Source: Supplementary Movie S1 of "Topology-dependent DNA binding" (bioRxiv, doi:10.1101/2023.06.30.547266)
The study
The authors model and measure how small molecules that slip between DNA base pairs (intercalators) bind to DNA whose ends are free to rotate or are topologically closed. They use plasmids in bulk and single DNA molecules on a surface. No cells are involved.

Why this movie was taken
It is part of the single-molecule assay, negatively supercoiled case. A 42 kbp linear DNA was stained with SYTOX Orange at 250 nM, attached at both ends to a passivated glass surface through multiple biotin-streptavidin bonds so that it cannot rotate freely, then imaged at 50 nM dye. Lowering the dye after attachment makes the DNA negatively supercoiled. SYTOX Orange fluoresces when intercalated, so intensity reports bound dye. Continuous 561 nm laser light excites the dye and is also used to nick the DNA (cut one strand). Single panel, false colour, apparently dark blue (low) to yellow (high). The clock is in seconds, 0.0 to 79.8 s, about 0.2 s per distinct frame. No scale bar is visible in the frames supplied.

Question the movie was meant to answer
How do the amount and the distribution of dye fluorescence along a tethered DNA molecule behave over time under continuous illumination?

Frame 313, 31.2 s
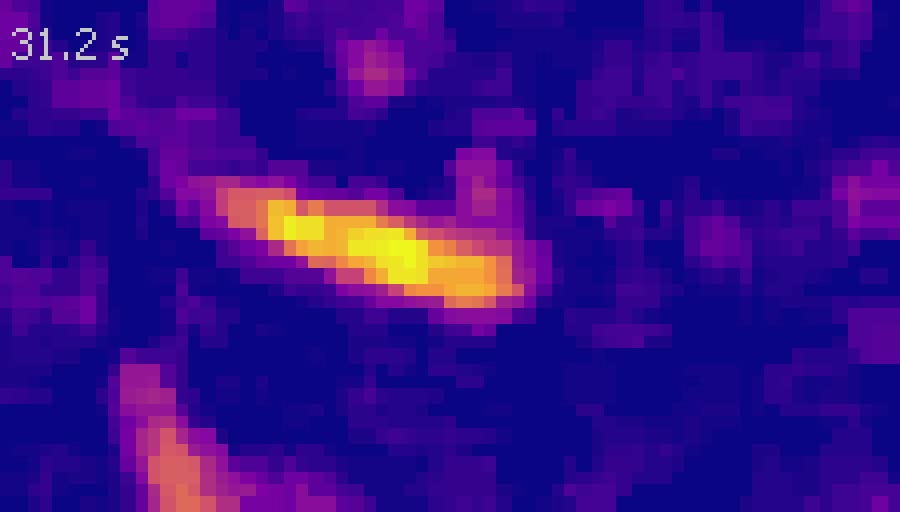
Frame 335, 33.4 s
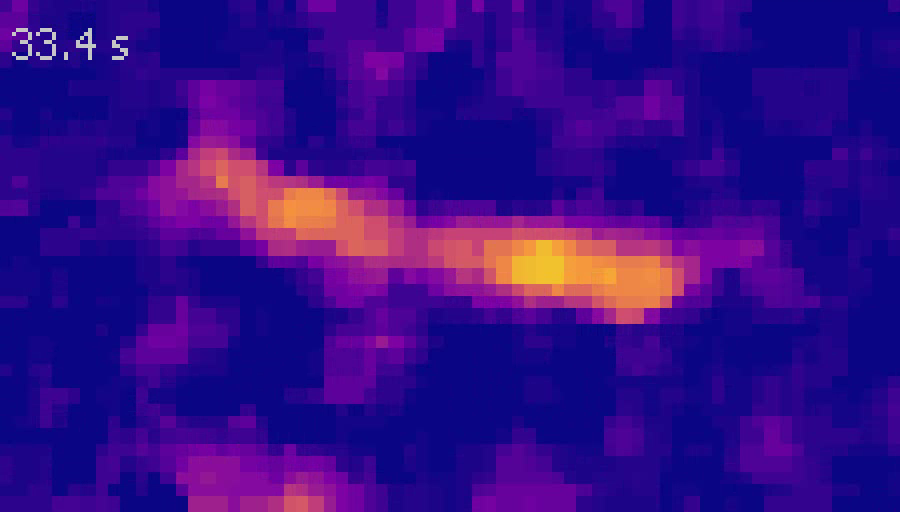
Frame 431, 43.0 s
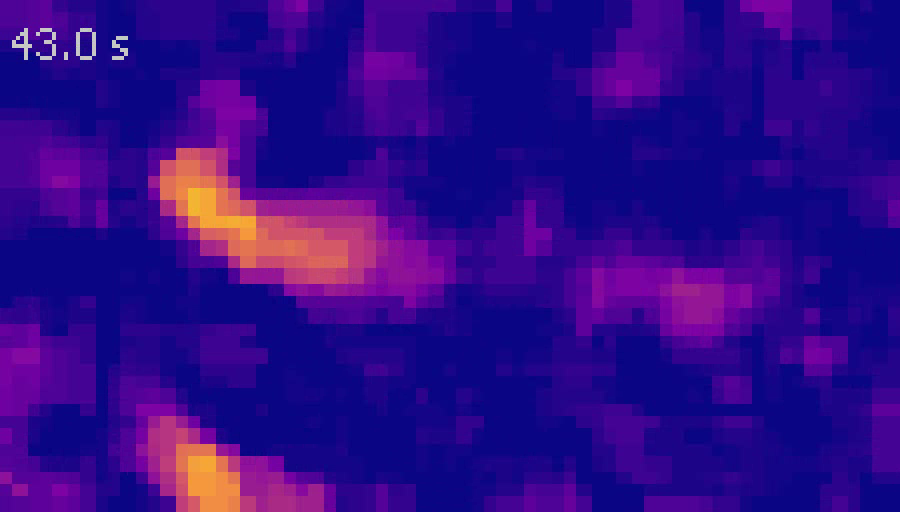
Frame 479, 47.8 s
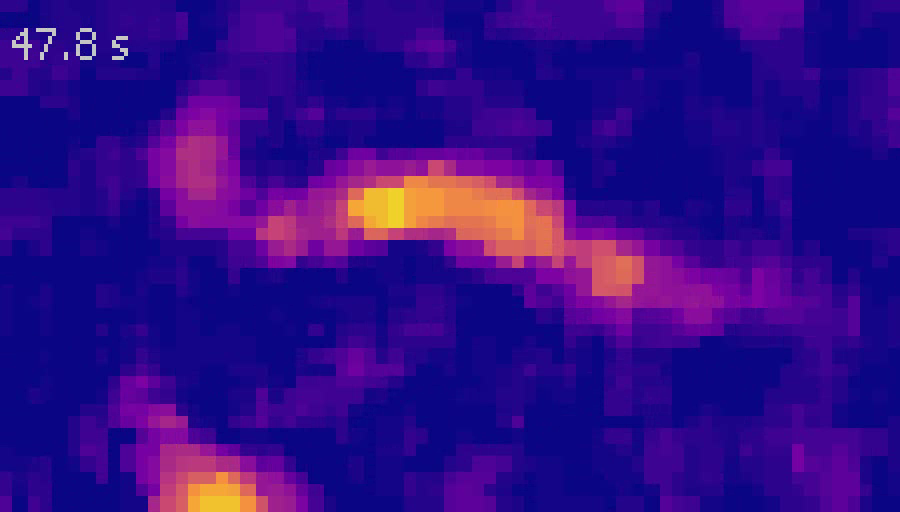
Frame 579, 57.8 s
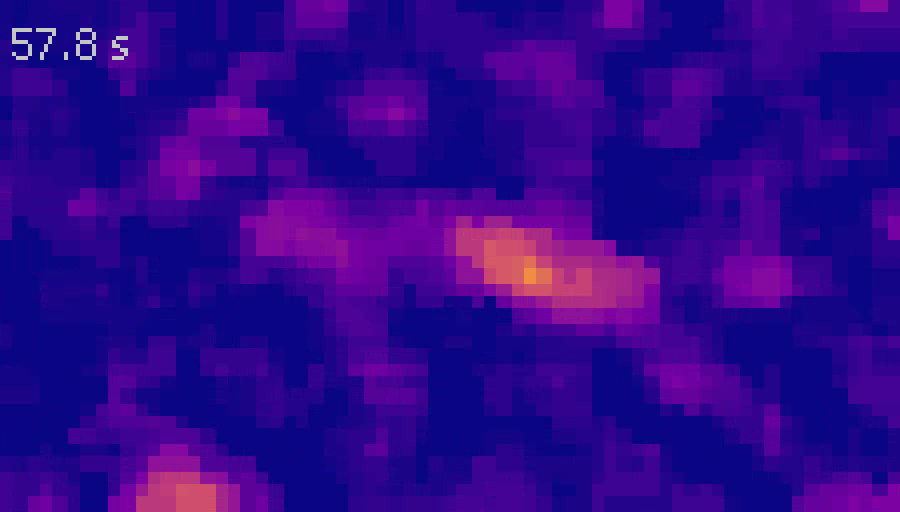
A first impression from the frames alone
Dye is lost abruptly, but the DNA layout takes about 5 s longer to relax. The notes place a drop of about a third in summed dye signal at 42.4-42.6 s. Dye-dense DNA still sits beside the near anchor at 43.0 s, saturates at 43.2 s, and is still the brightest stretch at 45.6 s, with thin signal farther along. If a single nick lets the whole molecule swivel, plectonemes should unwind everywhere at about the same time. A lag confined to one side suggests a residual coil, bunched slack, a surface-held segment, or a near portion that is topologically separate and did not relax with the rest.

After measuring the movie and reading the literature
Dye-bright DNA bunches beside one anchor after relaxing
In the one molecule filmed (1 event), DNA signal moves abruptly to one end as the coils disappear and then spreads out again, but the total dye signal takes even longer to settle, so the claimed order of fast dye loss then slow layout change is not shown, and the movie's clock runs about five times slower than the paper's figure of the same event.

A long DNA molecule held at both ends and underwound carries bright coils. When one strand is cut, the coils vanish and dye leaves. The first reader saw dye fall in 0.2 s while a bright patch stayed near one anchor for about 5 s.

What speaks against that comes first. The dye loss was not complete at 42.6 s. The total fell from 370 to about 260, stayed near there to 50 s, and then fell to 188. So a slow layout following a finished dye loss is not shown. There is 1 event in 1 molecule, colours are clipped, and the raw images, many aligned molecules and a known nick site that the claim needs are not available.

What is seen: at 42.2 s signal moves to the near quarter. Its share reached 0.49 for 1.2 s, a level met in 0 of 199 earlier and 0 of 144 later overlapping windows. The brightest stretch stayed there for 20 frames, though this count shrinks with a wider measuring window. From 43.4 s the share was 0.35, within the usual range. The quarter stayed brighter than its late level until about 50 s, but so did the rest.

In my first version I said the patch fades as dye unbinds. Further tests went against this. The quarter's rate is close to the paper's dye rate, but the rest fades far more slowly, the total stays too high at 47-50 s, and a single step fits the late part nearly as well. While the quarter dimmed, the rest did not, which looks more like DNA spreading out. Clipping could make some of this.

The movie is the recording in Figure 6: 3 of 3 stills in panel C match, at times five times shorter. For the second movie only the time of the change agrees; 0 of 3 stills matched exactly among the frames viewed. If Figure 6's clock is right, as the text's fast frame rate suggests, the '5 s' is about 1 s. That is inference.

The likeliest reading (60%) is ordinary: the last coil, or slack it freed, lay beside the anchor and spread. A coil outliving the others, chance slack, or a separate segment remain possible, in falling order. Cause and mechanism are untested. The positive-twist movie does not show it clearly and no second movie of this kind exists.

The nearest paper is the published version. The lingering band is already plotted in Figure 6A and C; only its position and lifetime go undiscussed in the passages read. The score is low.

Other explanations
1. A real residual coil outliving the rest (17%). For: bright compact spot at 42.2-43.4 s, exceptional share. Against: coil and slack look alike; nick time unknown, and the spot could precede full release.
2. Chance slack fluctuation in already nicked DNA (13%). For: one event chosen after viewing; run length depends on the window; ordinary share after 43.4 s. Against: 0 of 144 later windows reach the first 1.2 s.
3. Topologically separate or surface-held near part (7%). For: Q1 stays high to about 50 s while the total has a plateau and a second fall, as two-step relaxation might give. Against: coils move in and out of that quarter before 42 s (kymograph); in the second fall both Q1 and the rest decline.
4. Focus, light or display artefact alone (3%). Neighbour: 77, 69, 71 across the event, then 57 at 45-47 s, so it is not perfectly steady. Clipping distorts totals and exaggerates the empty far half, and could itself make part of the plateau.

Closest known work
Nearest: PMC10783501 (opened by keyword), published version of this paper. Same: this assay, dye-limited loss, writhe relaxation >=80 ms, hopping. Left as new: only the position and lifetime of a one-sided residual in 1 molecule, already visible in the preprint's Fig 6A and C.
PMC6301789 (opened by keyword): spots vanish on photo-nicking, sequence pins plectonemes, relaxed DNA is evenly bright on average. Differs: no nick-aligned profile in passages read.
PMC13365190 (opened by keyword): 22 nick-aligned negatively supercoiled molecules, intensity only, 200 ms exposure. Differs: no position-resolved relaxation in passages read.
PMC4557362 (opened by keyword): SYTOX Orange among six dyes; off-rate depends strongly on tension and salt. Supports dye kinetics as a time scale and warns that one off-rate need not apply here; the SYTOX Orange value was not in the passages returned.

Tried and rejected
Dye-unbinding account of the patch: tested against total, rest and step fits and withdrawn as main cause. S2 stills against Fig 6G: 0 of 3 exact. S1 whole-molecule fit: break time 37.6-41.2 s, earlier than the visible change at 42.2 s; saturation was already falling from about 38 s. First fit to the rest did not settle. Share over 42.2-47.6 s: 0.37, reached by 2.2% of earlier and 0.8% of later windows, driven by the first second. Lateral-motion correlation did not decide between clocks. Single neighbour used as focus control: no flash, some drift.

